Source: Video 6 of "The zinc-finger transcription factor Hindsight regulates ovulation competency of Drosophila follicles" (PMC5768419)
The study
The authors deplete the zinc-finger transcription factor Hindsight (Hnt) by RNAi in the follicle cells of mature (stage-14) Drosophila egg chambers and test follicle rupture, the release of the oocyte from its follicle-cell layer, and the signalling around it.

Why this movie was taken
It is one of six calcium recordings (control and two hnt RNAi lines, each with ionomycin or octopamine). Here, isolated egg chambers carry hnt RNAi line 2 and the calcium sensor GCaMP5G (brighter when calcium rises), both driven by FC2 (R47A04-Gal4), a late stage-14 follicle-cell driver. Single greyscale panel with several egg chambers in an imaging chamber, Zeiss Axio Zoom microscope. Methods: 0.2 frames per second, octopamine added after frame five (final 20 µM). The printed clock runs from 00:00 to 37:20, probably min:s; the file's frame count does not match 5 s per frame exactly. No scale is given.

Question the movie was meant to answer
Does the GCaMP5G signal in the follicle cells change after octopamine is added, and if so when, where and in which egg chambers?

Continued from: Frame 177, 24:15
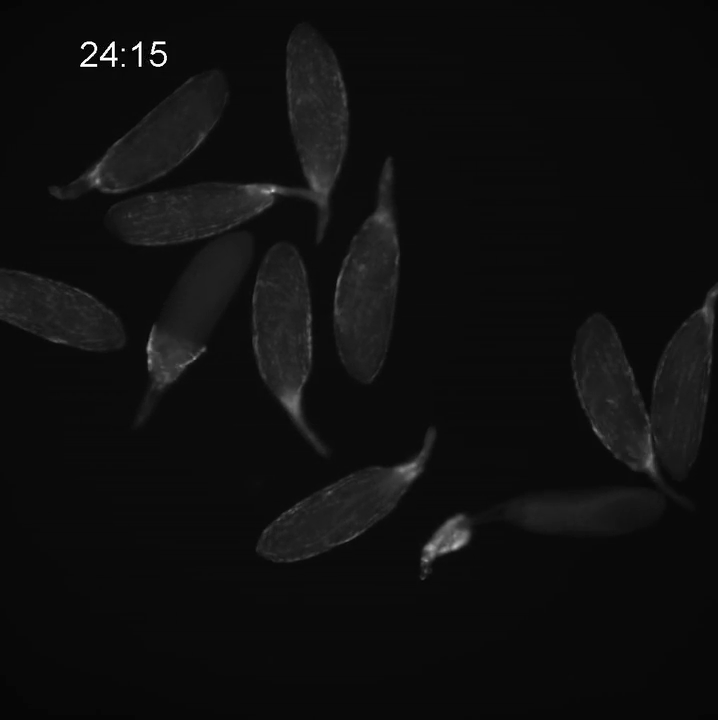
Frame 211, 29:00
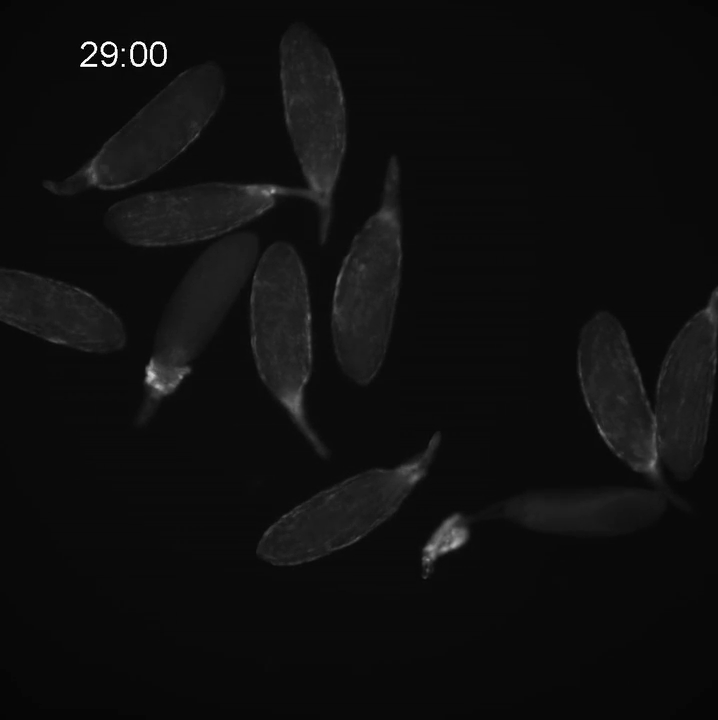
The second Hnt-depleted follicle-cell layer has now nearly finished stripping off its egg. In the chamber left of centre, the torn margin moves toward the appendages fastest until about 25:45, slows by 26:35 and then creeps. The sleeve crumples into a short, lumpy collar on the egg's anterior end and appendage base. The egg moves little along its own axis, so this is mainly the layer shortening, probably by recoil or contraction until the packed tissue resists further compaction. Normal follicles also take about ten minutes for the posterior half and then only about four for the rest [PMC4608792], so once opened this layer moves at close to normal speed. Unlike the first cap, this collar has not slid out along the appendages.

GCaMP5G brightens as the collar shrinks, with no flash before it. Its summed signal grows only modestly, so crowding of cells remains the simplest explanation; calcium could still contribute.

The other attached layers show steady or slightly weaker signal, with no wave, and the far-side pair only drifts. Clear stripping is thus confined to two of about eleven chambers. In earlier work, normal follicles kept an intact layer for three hours without octopamine [PMC4608792], so the hormone probably triggered this second rupture, which followed a calcium rise; handling damage cannot be excluded without an untreated sample here.

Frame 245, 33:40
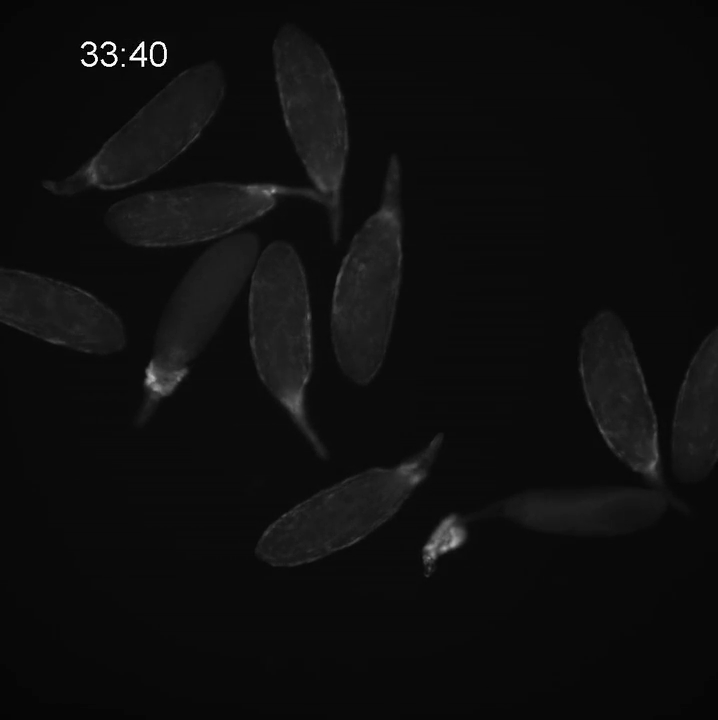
Both ruptured Hnt-depleted follicle-cell layers have nearly stopped moving, and no third chamber clearly begins to strip. The collar left of centre stays on the egg's anterior end and barely narrows while the bare egg holds its place, so its recoil or contraction is probably spent, or balanced by friction and packed tissue. Collar and cap keep their shapes, and the collar dims slightly. Bleaching or falling calcium could explain that, but the signal is not building toward a late surge.

In the attached layers, GCaMP5G is steady or slightly weaker, with softer streaks and no wave. The outer chamber of the far-side pair separates from its neighbour after 30:30, mostly by 32:10, and loses its sharp lengthwise streaks as it moves. A roll or focus change is therefore likelier than a calcium fall, although wrinkles relaxing as contact ends could contribute. About half an hour after octopamine, most layers still hold their eggs, but how much Hnt loss explains this needs the control recording.

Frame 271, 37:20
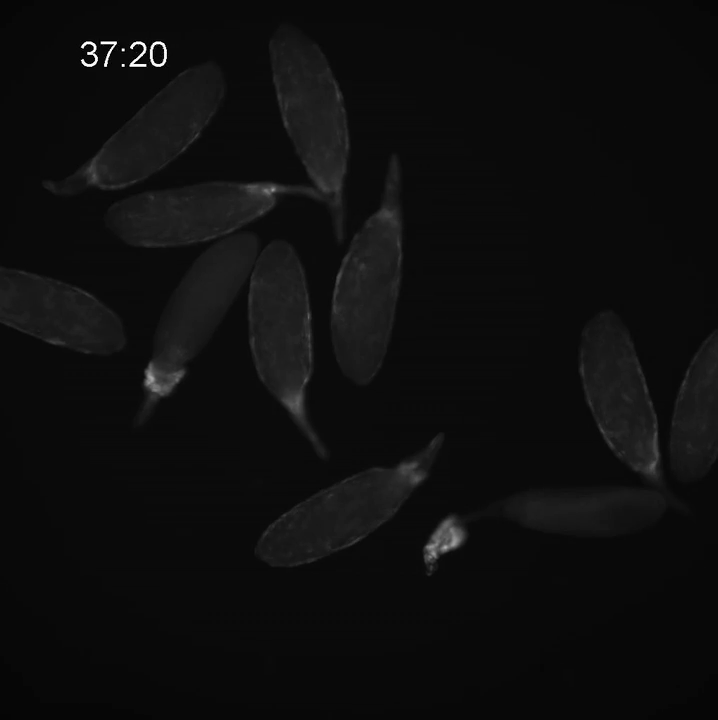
The Hnt-depleted follicle cells end the recording without a late calcium response. GCaMP5G stays steady or fades slightly in the attached layers, and no posterior-led wave appears. In the chamber nearest the shed cap, the fine rim and flank streaks soften gradually while the egg and appendages stay put. Bleaching, a slow focus change or relaxing wrinkles could each explain that, as could a small fall in resting calcium.

The collar left of centre and the cap on the other bare egg barely change shape, so recoil or contraction is nearly spent in both. They dim slowly without flashing. No third layer opens.

Over the whole movie, then, the only candidate octopamine response is the weak, staggered rise that starts at about five minutes, peaks at roughly ten to eleven and fades. At its peak the body signal is about 1.4 to 2.1 times its low point. In the study's control octopamine recording, follicle cells start brightening at the same time but reach about threefold, so here the size is reduced, not the timing. That fits reduced Oamb signalling after Hnt loss. The two strippings do not test this well: normal rupture is scored over about three hours [PMC4608792], and in the control, too, most layers are still on at this time.

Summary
In normal ovulation, octopamine acts through the receptor Oamb to raise follicle-cell calcium. This activates Mmp2, so the layer breaks posteriorly and frees the oocyte. Here, Hnt-depleted follicle cells start dim (00:00), with small, probably spontaneous anterior flickers by 00:20, and dim further up to 04:50. A weak, staggered GCaMP5G rise then starts at about 05:15 in most of about eleven chambers, grows until about 10 to 11 min, and fades from then on.

Two layers come off. One withdraws from about 02:00, before any general rise, clears the egg by 11:35 and compacts on the appendages by 15:20; damage or earlier trimming may have opened it. The other opens at its posterior end at about 08:15, some two minutes after its own GCaMP5G began to rise. It peels slowly, retracts faster after 22:20 and becomes a collar by 29:00. This matches normal octopamine-induced rupture, which takes about ten minutes for the posterior half and four for the rest [PMC4608792]. The other layers still enclose their eggs at 37:20.

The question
Mostly answered. GCaMP5G does change after octopamine, but weakly: from about five minutes it rises along the body of most chambers and at several appendage bases, to about 1.4 to 2.1 times its low point at 10 to 11 min (compare 04:50 with 09:50). The delay itself is normal. In the control octopamine recording, chambers also stay dim until about 05:00 and then reach about threefold (2.7 to 3.4), brightest at the appendage bases and not posterior-led. With the other hnt RNAi line, octopamine gives 1.1 to 2.1 times. With ionomycin, follicle cells of this movie's genotype reach about 1.8 to 2.6 times, so they can raise calcium when the receptor is bypassed, though the ranges overlap. A weak step at or near Oamb is therefore likely, in line with the reported role of Hnt in promoting Oamb and Mmp2 expression [PMC7239656]. Movement, focus, autofluorescence and bleaching blur small changes, each condition is one recording, and the addition is not marked. Stripping is a poor measure here, because most control layers are also still on at 37 min.

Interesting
1. Intact chambers fill out, from creased at 00:00 to smooth and plump by 24:05; two measured across the middle widen by about 30% by the end. Control chambers also widen, so neither Hnt loss nor missing octopamine response explains it; water uptake in the culture medium is likely. Full egg activation is less likely, because eggs released in this medium were not fully activated in earlier work [PMC4608792]. Moderately sure; rolling contributes. Test: measure volume in 3D across osmolarities.

2. The first cap's summed signal grows several-fold between 05:45 and 09:50, while the other chambers brighten, then levels off. Crowding concentrates light but adds little, so calcium probably rises even in a detached layer; tissue emerging from behind the egg adds some. The later collar gains much less. The increase is clear; its cause is a guess. Test: co-express a calcium-insensitive red protein and measure the ratio.

3. Signal stays brighter at several appendage bases, including in intact chambers (15:20 to 37:20), as in the control recording, so this is a normal feature. Anterior follicle cells could hold higher calcium, express more sensor or simply overlap. The pattern is fairly certain; its meaning is not. Test: image the same red reference protein there.

